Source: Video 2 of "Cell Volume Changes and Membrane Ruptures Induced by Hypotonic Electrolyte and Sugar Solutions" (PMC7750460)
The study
The authors expose Chinese hamster ovary (CHO) epithelial cells, grown on a glass-bottomed chamber, to diluted electrolyte medium (Leibovitz's L-15 with water), to sucrose solutions of matching osmolarity, or to distilled water. They follow cell volume, shape and the state of the plasma membrane for up to 60 min at 37°C, and compare the results with a theoretical model.

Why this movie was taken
It belongs to the fluorescence part of the work. The green signal is most likely calcein: cells were given calcein AM for 20 min, then washed, and the growth medium was replaced with the test solution just before imaging. Calcein marks the cell content. Single panel, one field of view, fluorescence confocal microscopy with a 60× objective. The exact solution is not stated for this file; it is probably distilled water or a very dilute medium. Fluorescence was recorded at between 1 frame/s and 1 frame/10 min; the interval here is not given. No clock or scale bar is visible in the frames shown.

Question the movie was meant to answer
How do the fluorescence and outline of individual cells behave over time in the test solution, and do cells differ?

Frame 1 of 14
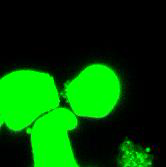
These are CHO cells, an adherent epithelial line, probably loaded with calcein. Esterases in living cells cut calcein AM into a charged dye that an intact plasma membrane holds inside, so the signal reports both viability and membrane integrity. In dilute medium, water enters down the osmotic gradient, partly through the lipid bilayer itself. The cell can accommodate swelling by unfolding membrane reserves and detaching from its cortex, and can limit it by releasing ions and organic osmolytes through volume-regulated channels. If those fail, tension may open pores or rupture the membrane. The experiment asks which outcome each cell reaches.

At this point the cells already differ. Several neighbours retain abundant dye right up to smooth, sharp borders, so their membranes are still a working barrier; saturation would hide modest dilution or leakage. One is nearly round yet keeps flattened sides, and another remains elongated with a bulging end, so rounding is incomplete, though swelling cannot be judged without an earlier frame. Fine granular material beside the rounded cell may be retraction remnants or small blebs. A separate cell is dim and speckled, having probably lost its cytosolic calcein while organelles or vesicles kept some; it may have been damaged before imaging.

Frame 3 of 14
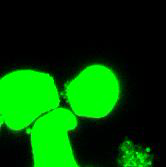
The intact cells are still holding their calcein, so none has visibly ruptured over this interval. The one difference is in the rounded cell: its free, domed side draws in slightly and steadily, by a few percent of its width, while the flattened sides near its neighbour stay put. The neighbouring cells barely move, which argues against a shift of the whole field or general bleaching.

The rounded cell may be losing a little volume, as when swollen cells release ions and osmolytes through volume-regulated channels and water follows. It could equally be leaking or diluting dye slowly: its interior is saturated, so thin edges could dim below saturation and mimic shrinkage. A small focus change along its curved side is also possible. The fixed sides probably mark where adhesion to glass or crowding restrains it.

The granular fringe persists without growing, so it gives no sign of active blebbing. The speckled cell keeps its dim, punctate residue, consistent with dye loss before imaging.

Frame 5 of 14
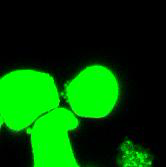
The intact cells still hold their calcein, and the rounded cell's free dome goes on receding, so that its profile is now about 4% smaller than at the start. Slow volume loss through osmolyte release, or slow dye loss that dims the margin, both remain possible. The speckled cell, whose signal is not saturated, fades only slightly over the same period, so bleaching alone is too weak to explain the receding dome.

The elongated cell's bulging end may be edging outward next to the rounded cell, while its shaft keeps its width. The shift is only about 2% of the cell's width and appears in the latest frame alone, so it is close to the limit of what can be told. If real, pressure may be driving cytoplasm into a weakly held region where membrane has left the cortex or adhesion is poor. The lobe is full of calcein, so it is sealed and continuous with the cytosol; one optical section cannot say whether the cell has gained volume.

Beside the speckled cell, a small calcein-holding particle disappears abruptly, probably a vesicle or bleb that burst, detached or left focus. The speckled residue itself persists, and no intact cell shows sudden dye loss.

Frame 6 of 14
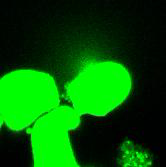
The rounded cell's plasma membrane has now opened abruptly, and calcein is escaping. The dye forms a plume, brightest against the flank between the granular fringe and the dome and fading outward, while the opposite margin stays sharp, so the breach is probably local rather than a general loss of barrier. A small dye like calcein disperses quickly in water, so the steep gradient suggests outflow is continuing. The cell body is still saturated, and hides how much has gone.

At the same time the dome lurches outward by about a fifth of the cell's width, roughly at right angles to the plume rather than opposite it. The fringe side stays nearly in place, probably anchored, and the margin beside the elongated cell becomes indented. Simple recoil from the jet would push the cell the other way from the plume, so it fits poorly. A bleb-like surge of cytoplasm into a dome whose cortex has failed fits better, and partial release from the glass is also possible; the larger profile need not mean more volume.

The elongated cell's lobe steps outward by about a twentieth of its cell's width, and the dark cleft between it and the ruptured cell closes. The lobe may be filling space or being pulled by contact. Neither neighbour shows a plume, so rupture is an individual event. The rounded cell's earlier slight recession, if it was volume regulation, did not protect it.

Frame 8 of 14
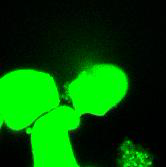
The ruptured cell is still leaking calcein through a local opening that has not resealed, but the outflow is weakening. The plume loses about half its brightness over two frames without becoming narrower, and stays attached to the same flank, where a blurred notch has now appeared between a small shoulder and the dome. This notch probably marks the breach, with dye depleted or the surface caving in just behind it.

The rapid lurch has given way to retreat: the dome and far side draw back by about a twentieth of the cell's width, and the cell's edge pulls slightly away from the granular fringe. Deflation as pressure vents would explain both this and the weaker plume. Falling dye concentration would too, since the softened far margin may be dropping below saturation without moving. Partial narrowing of the hole cannot be excluded while the interior is saturated. Much calcein is still inside, as expected if a small pore limits its escape.

The neighbours keep their outlines and sharp margins, and the elongated cell's lobe holds its new position, so the leaking cell has not visibly affected their membranes.

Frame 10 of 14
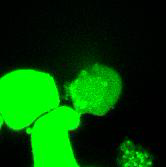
The ruptured cell has now lost enough calcein to fall below saturation. The loss is its own: the speckled cell, which is dim enough to register bleaching, fades by only a few percent over the same frames, while the dome loses well over a third. The dome and far side dim first and the anchored side follows. The plume weakens by about two fifths at the same time, which fits a falling internal concentration behind a breach that stays open; narrowing of the hole is not needed to explain it.

The cell also deflates in profile: its far side draws in by roughly a tenth of its width, and the now-unsaturated margin makes real retraction more convincing than an edge artefact. The indented margin beside the elongated cell and the attached side hold their place.

Fine grains and a brighter patch near the elongated cell now show through, probably organelles or thicker cytoplasm retaining dye. The smoother, dimmer dome may be thinner or organelle-poor, as expected of a bleb-like region; a bright-field movie from the same study shows a rounded cell with just such a clear bulge beside its organelles. This cell increasingly resembles the speckled one, supporting earlier rupture there.

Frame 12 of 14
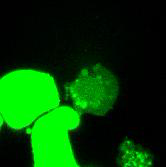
The ruptured cell is still draining its diffusible calcein. Its dome and the plume fade nearly in proportion, each to roughly half, so dye leaves at a nearly constant fraction of what remains and the breach shows no sign of narrowing. A faint plume is still attached beside the gap in the flank, which has become darker and more distinct, so there is no sign of resealing. The far side draws in only a little more.

As the cytosolic signal falls, compartments that keep dye stand out. The patch near the elongated cell resolves into bright grains, with more grains along the anchored side; these are probably organelles or vesicles with their own intact membranes, or dye bound to cell material. They border a smoother central region that could be the nucleus, though calcein alone cannot identify it. The shoulder beside the breach rounds into a small bleb. It loses much less signal than the dome and ends clearly brighter, suggesting it is sealed off or joined by a narrow neck. A bright body in the dome stands out briefly, then vanishes, by bursting or leaving focus.

The neighbours remain full and sharply bounded.

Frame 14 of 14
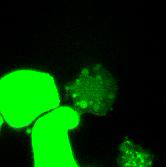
The ruptured cell has lost most of the diffuse calcein in its dome, but it has not sealed: a very faint plume still rises beside the breach, and the gap in its flank stays open. The dome keeps draining at nearly the same fractional rate. The central body dims more slowly, so some of its remaining signal is probably bound or held in compartments. The far side draws in slightly. The attached side also thins, leaving a pointed strand toward the fringe, perhaps a remaining adhesion tether.

Several grains along the attached side fade, while the patch near the elongated cell condenses in appearance to one bright, rounded body. Some compartments are therefore probably leaking sooner than others. The bleb beside the breach dims about as much as the central body but much less than the dome, so a narrow connection and complete sealing both remain possible.

A small calcein-holding body between the two intact neighbours loses about a quarter of its signal, the speckled cell weakens slightly, and the elongated cell's lobe draws back by a few percent of its cell's width. Because these coincide, a small focus change may contribute to all of them; local leakage or bleaching could too. The neighbours remain saturated and otherwise well bounded. Under the same solution, then, one cell ruptured while others kept their barrier.

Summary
CHO cells convert calcein AM into calcein, which an intact plasma membrane retains. In dilute medium, water entry is expected to load the membrane and cortex; unfolding membrane reserves and releasing osmolytes can relieve this, and rupture follows if they fail. With no clock shown, times are frame numbers.

In frames 1–5, the intact cells kept their dye and the rounded cell's free side receded by a few percent. By frame 6, the rounded cell had opened locally: calcein streamed from the flank between its fringe and its dome, and the dome lurched outward by about a fifth of the cell's width. By frame 8, the plume had halved and a notch probably marked the breach. By frame 10, the cell had fallen below saturation and drawn in; grains that kept dye were becoming visible. The plume then faded roughly in step with the dome and was very faint, but still present, at frame 14, when the dim body held a few bright compartments. Its neighbours stayed saturated. The speckled cell had probably lost its cytosolic dye before imaging.

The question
Cells clearly differ. One held its calcein through frame 5, ruptured by frame 6, and was still draining at frame 14, by which time its dome had lost at least three quarters of its signal. Its outline receded slightly, jumped outward, then shrank to a little less than its starting width. The elongated cell's lobe stepped outward when its neighbour ruptured, by about a twentieth of the cell's width, held through frame 10 and drew back slightly by frame 14; the large neighbour changed little. Neither visibly leaked.

The movie answers the question partly. The contrast in barrier loss is clear in frames 5, 8, 10 and 14. Saturation hides modest dilution or slow leakage, one optical section cannot give volume, and the solution and frame interval are unknown. One observed rupture cannot establish how often it happens, or its trigger.

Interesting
The ruptured cell's dome lurched roughly at right angles to the leak while its fringe side stayed anchored. That fits simple recoil poorly; cortical failure with a bleb-like surge, or detachment, could each explain it, and the cause is uncertain. Imaging actin, membrane and adhesions together, with fast z-stacks, would separate them.

The breach showed no resealing: once the dome was below saturation, plume and dome faded nearly in proportion, as expected of a hole that stays open. Membrane repair in other cells depends on calcium [PMC4814109], so low calcium in a very dilute medium may have prevented it. Persistent leakage is fairly certain; the calcium explanation is a guess. Adding calcium at fixed osmolarity, with a membrane-impermeant dye supplied after rupture, would test it.

Some compartments kept calcein after much of the cytosol had drained, and one near the elongated cell came to look like a rounded body by frame 14. They may be organelles whose membranes survived, vesicles, or bound dye. Selective retention is fairly certain, their identity is not. Lysosome, mitochondrial and endoplasmic reticulum markers would identify them, and bleaching single bodies would test whether they are sealed.

